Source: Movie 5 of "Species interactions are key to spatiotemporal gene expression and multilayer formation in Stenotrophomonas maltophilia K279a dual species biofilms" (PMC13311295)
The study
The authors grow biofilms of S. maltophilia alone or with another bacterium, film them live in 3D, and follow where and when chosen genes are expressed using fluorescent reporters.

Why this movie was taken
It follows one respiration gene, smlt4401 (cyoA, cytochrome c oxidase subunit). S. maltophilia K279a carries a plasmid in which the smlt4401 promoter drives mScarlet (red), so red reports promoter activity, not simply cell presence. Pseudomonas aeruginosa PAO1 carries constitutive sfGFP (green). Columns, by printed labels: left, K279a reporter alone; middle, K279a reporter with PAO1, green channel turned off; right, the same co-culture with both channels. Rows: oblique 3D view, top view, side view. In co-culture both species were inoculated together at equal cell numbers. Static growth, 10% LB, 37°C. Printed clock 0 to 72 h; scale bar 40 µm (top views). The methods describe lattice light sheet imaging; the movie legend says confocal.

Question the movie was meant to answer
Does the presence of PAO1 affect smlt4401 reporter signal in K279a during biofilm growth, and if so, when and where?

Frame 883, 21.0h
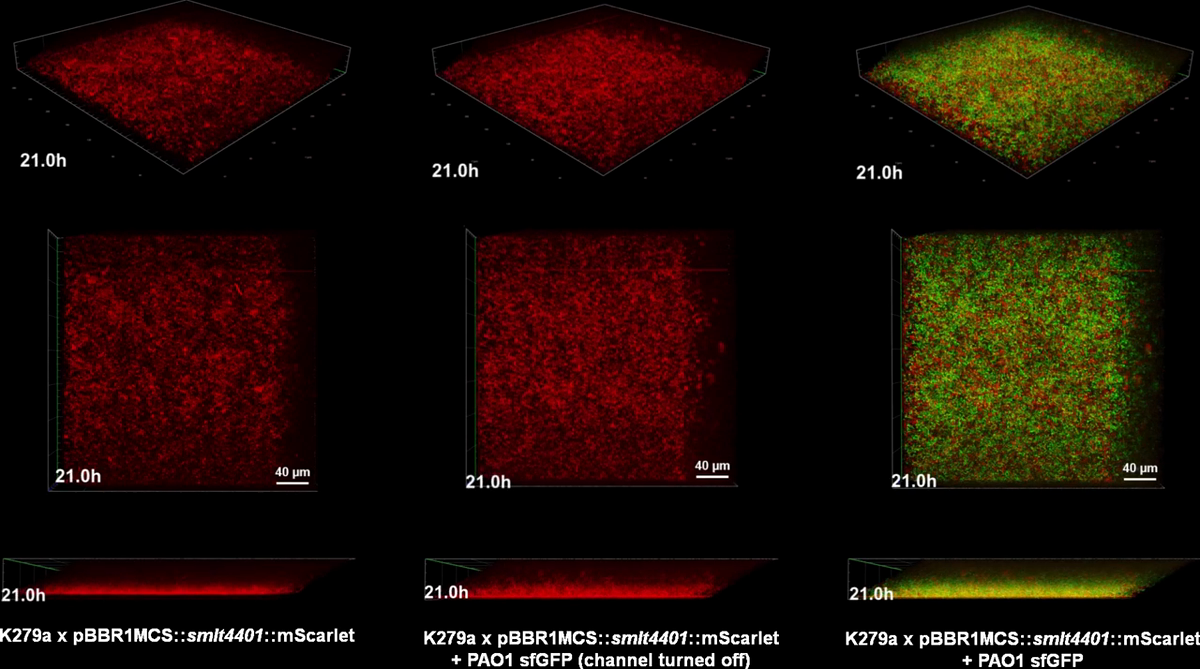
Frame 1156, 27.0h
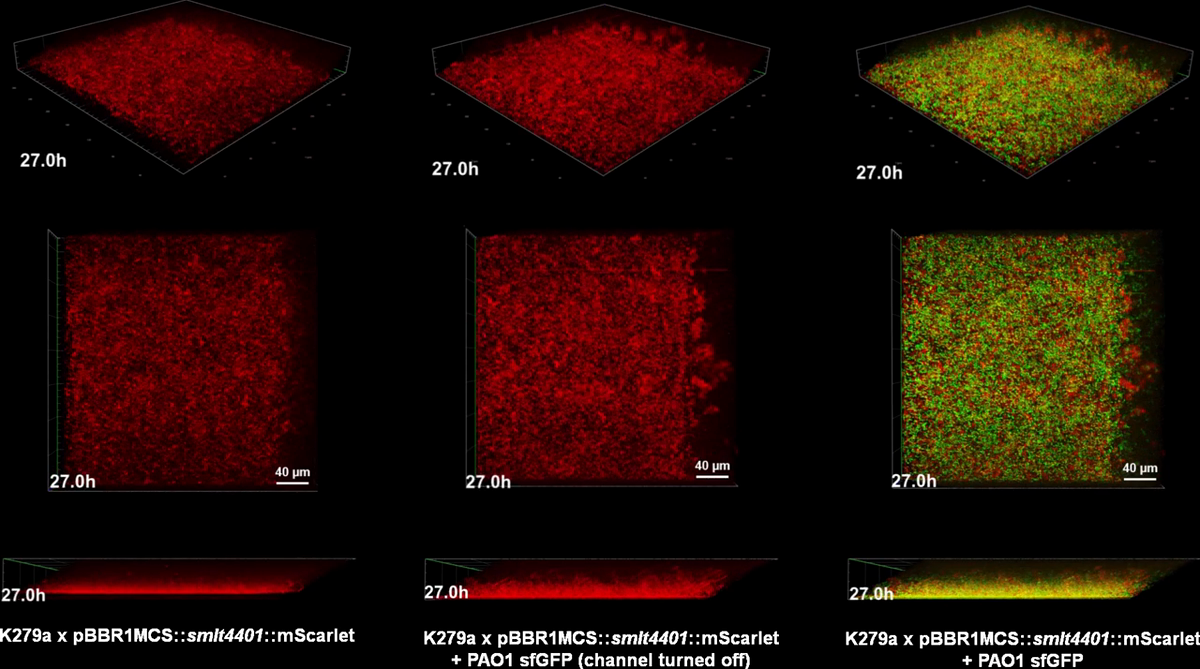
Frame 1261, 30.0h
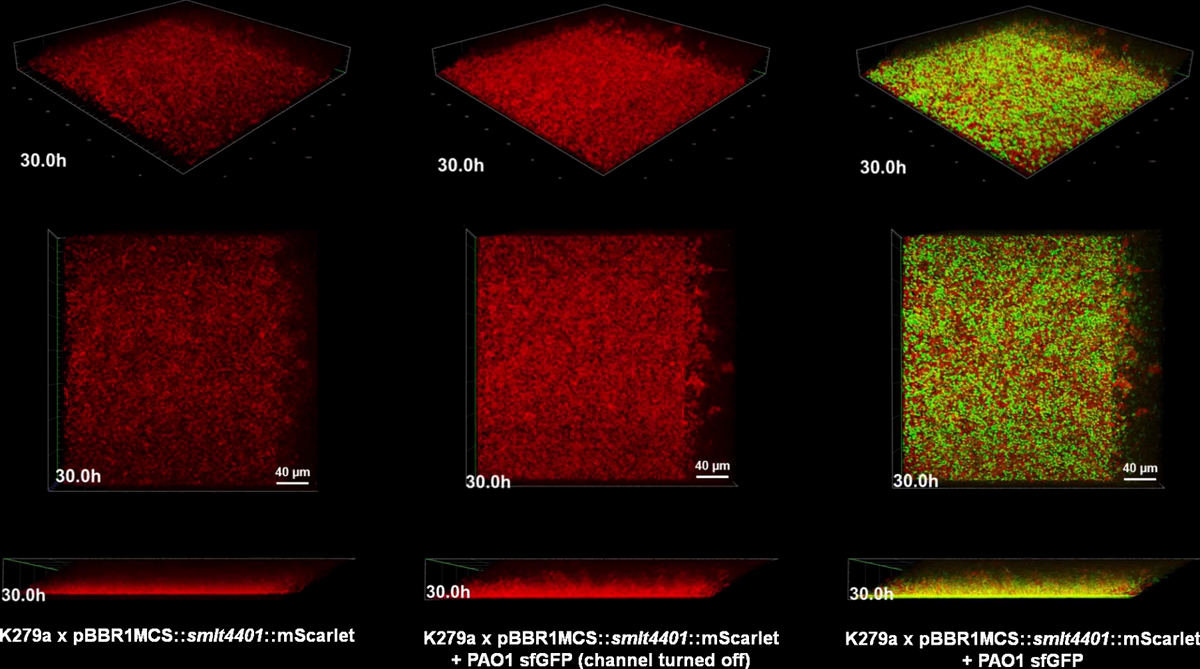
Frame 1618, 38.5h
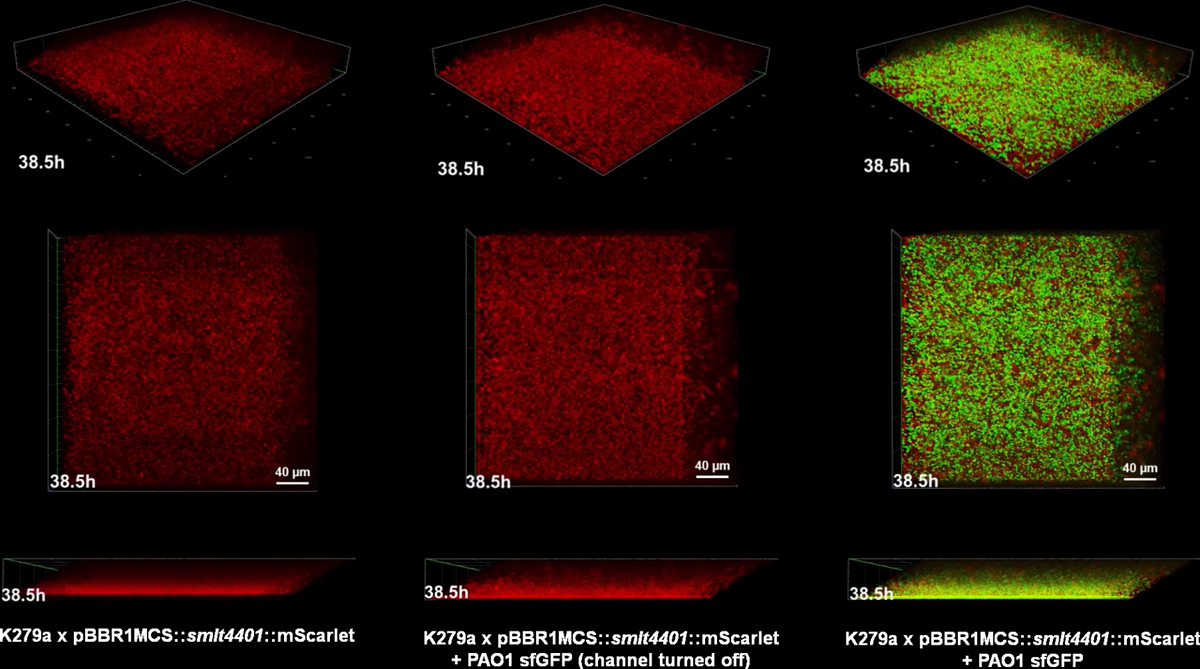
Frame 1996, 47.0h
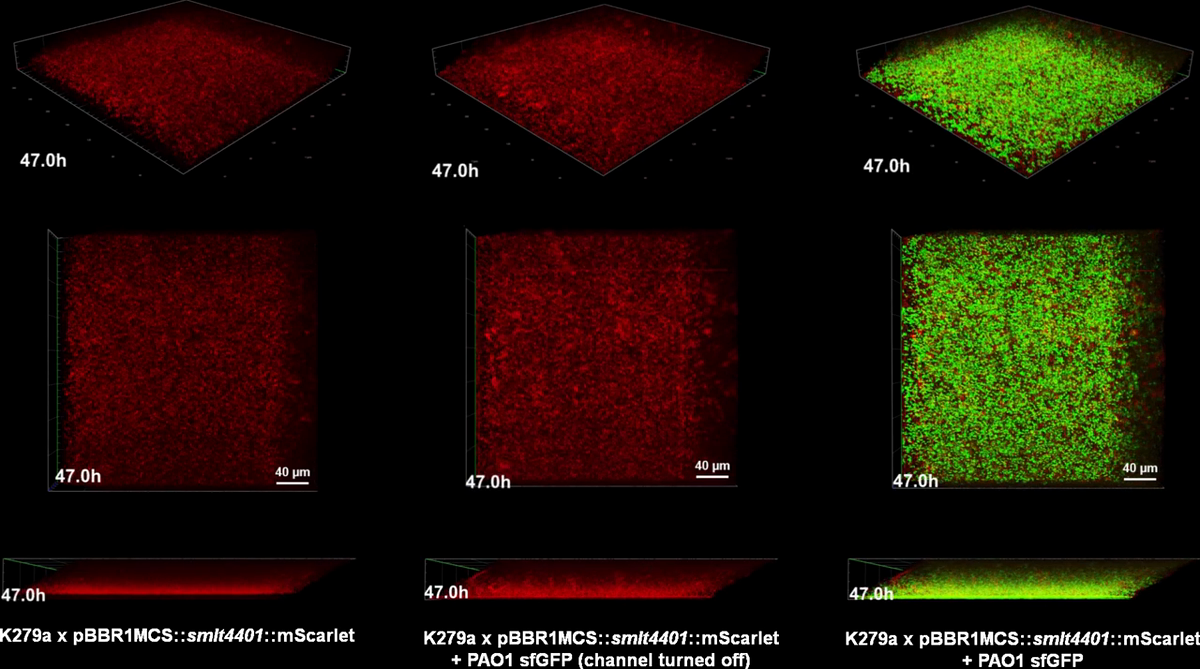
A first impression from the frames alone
Transient, co-culture-only surge of cyoA reporter signal that follows an abrupt PAO1 basal brightening. Frames: the co-culture reporter at 28.5 h is still a mesh with dark gaps. By 30 h it is bright and continuous, stays high to about 32.5 h, and has faded by 38.5-39 h. Monoculture barely changes over this time. PAO1's base brightens first, between 27 and 28.5 h. Inference: a pulse this short and delayed, rather than a steady elevation, suggests a triggered K279a response to a change made by PAO1, such as oxygen drawdown, cyanide or quinolone N-oxides. Growth of K279a into the gaps is the main alternative. sfGFP bleed-through is unlikely to explain it: the very bright PAO1 carpet at 0 h gave little mScarlet-channel signal, and the pulse fades while PAO1 stays bright or gains. A change in exposure or display scaling in the co-culture alone is not excluded.

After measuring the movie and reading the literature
Pseudomonas brightens at base before neighbour's reporter peaks
In one mixed biofilm, Pseudomonas signal at the base rose abruptly at about 27 hours, and roughly two hours later the neighbouring Stenotrophomonas respiration reporter rose for a few hours and then faded, but the film cannot tell whether cells switched the gene on or simply packed in.

The first reader proposed a short, co-culture-only cyoA pulse triggered by a change in PAO1. The tests that would show a trigger (constitutive K279a marker, replicates, oxygen or PAO1-mutant data) do not exist here, so the cause cannot be told from this movie.

The signals are real in the pixels of this one field. PAO1 green rises from 77 to 105 between 26.5 and 28.5 h, mainly at the base. Co-culture red is flat at 94-97 until 28.5 h, climbs to 127 by 31-31.5 h and is back to 93 at 38.5 h; monoculture drifts from 80 to 77 over 28-31 h. Half-rise times are 27.2 h for green and 29.4 h for red.

Several results cut against the proposed reading. The surge rides on a rise from about 5 h and decays over eight hours. K279a alone has its own transient, 55 to 87 units between 20.5 and 24 h, so a timed rise does not need PAO1. Red rises at most heights, not only the base. Where green rose earlier, red did not clearly rise earlier (map correlation 0.33). In Movie 6, the only other co-culture reaching 30 h, the PAO1 rise repeats at 29-30.5 h (1 of 1) but no red surge follows (0 of 1); strain and promoter both differ.

I first read a jump in top-view pattern persistence as PAO1 and K279a locking in place. A check at the base in side view did not bear this out: persistence there was already high, and adding a bright stable layer reproduces much of the jump. What survives is that new patterns appear: the 29 h green pattern is nearly absent at 26 h, and the 32 h red pattern is weak at 28 h.

The red rise is additive and fills dark gaps, which favours packing of reporter-positive cells. Fig. 9A, an intensity map, also peaks near 30 h, so higher expression per cell stays open. Bleed-through cannot cause the surge, since red is flat while green jumps. Gain and drift are unlikely.

In print, Fig. 9A already plots the peak and fade, though the text speaks of a progressive increase from 24 h. PAO1 induction of cyoA was reported in 2023 (PMC10714729). What remains new is the late PAO1 basal rise and its two-hour lead, which I did not find in the paper or in six searches; Fig. S6's image could not be opened. It merits a replicate with a K279a cell marker.

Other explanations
1. Per-cell cyoA response triggered by PAO1, about 30%. For: order, field-wide synchrony, Fig. 9A, cyoA known to be PAO1-induced. Against: additive rise, monoculture transient at 20.5-24.5 h, limited response to PAO1 supernatant, no surge in Movie 6 (0 of 1, different promoter and strain), n = 1. Oxygen, cyanide and N-oxides cannot be separated.
2. A common clock (oxygen or nutrient exhaustion) acting on both species, about 18%. For: monoculture has a timed transient; Movie 6 green rises at a similar time. Against: monoculture is flat at 28-31 h.
3. Exposure, gain or display scaling, under 5%. Against: gradual over 5-6 time points, background and upper volume nearly unchanged, additive form, channels move at different times. Metadata not available.
4. GFP bleed-through, under 2%. Red stays 94-96 while green jumps; red gain equal over green quintiles (26-32 units); red fades as green grows. A fine red-green correlation of 0.43 at 0 h and 0.19 at 60 h means a small constant bleed is not excluded.
5. Focus or stage drift, under 5%. Lateral shift 0-0.2 px; red base profile unchanged from 26 to 28 h. A 1 px base shift near 29.5-30 h overlaps the red rise but has reversed by 31 h with red still high.

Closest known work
Nearest opened: PMC10714729. Same species pair and gene: K279a cyoA (smlt4397-4402) upregulated with PAO1 by RNA-seq and seen with a P4401::mCerulean reporter; mechanism left open. In the passages read there is no hours-scale time course.
PMC13311295 (source, opened): same data; the peak near 30 h and the fade are plotted.
Left as new: only the late PAO1 basal rise and its lead of about 2.2 h over the reporter step, in one movie.
PMC11742914 (opened): Burkholderia cenocepacia oxidase reporters and cyanide; different genus, oxidase and assay.
PMC12632269 (search abstract only): P. aeruginosa quinoline and S. aureus respiration. PMC4584994 (search abstract only): P. aeruginosa inhibits S. maltophilia in mixed biofilm.
Six searches, limited to titles and abstracts, found no report of this sequence.

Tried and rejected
Cells stopping (pattern locking), my own first reading: top-view persistence jumps, and dimming plus noise does not mimic it, but the base band was already persistent before the event, and simply adding a bright stable layer to the 24 h pattern raises persistence from 0.22 to 0.68. Dropped as a claim. In Movie 6 the green base band goes from about 0.34-0.46 to about 0.6 at 31-34 h, weak support only.
Bleed-through as the cause: rejected.
Gain or scaling: not supported.
Drift or splice: shifts at most 0.2 px, each 0.5 h step distinct in the window; one isolated dip at 49.5 h lies outside it.
Spreading front: none seen; red and green onset maps correlate only 0.33, so local green does not clearly set local red timing.
Movie 6 monoculture as control: unusable, black bands and solid red blocks.
Deposited BiofilmQ data and metadata: not reachable.

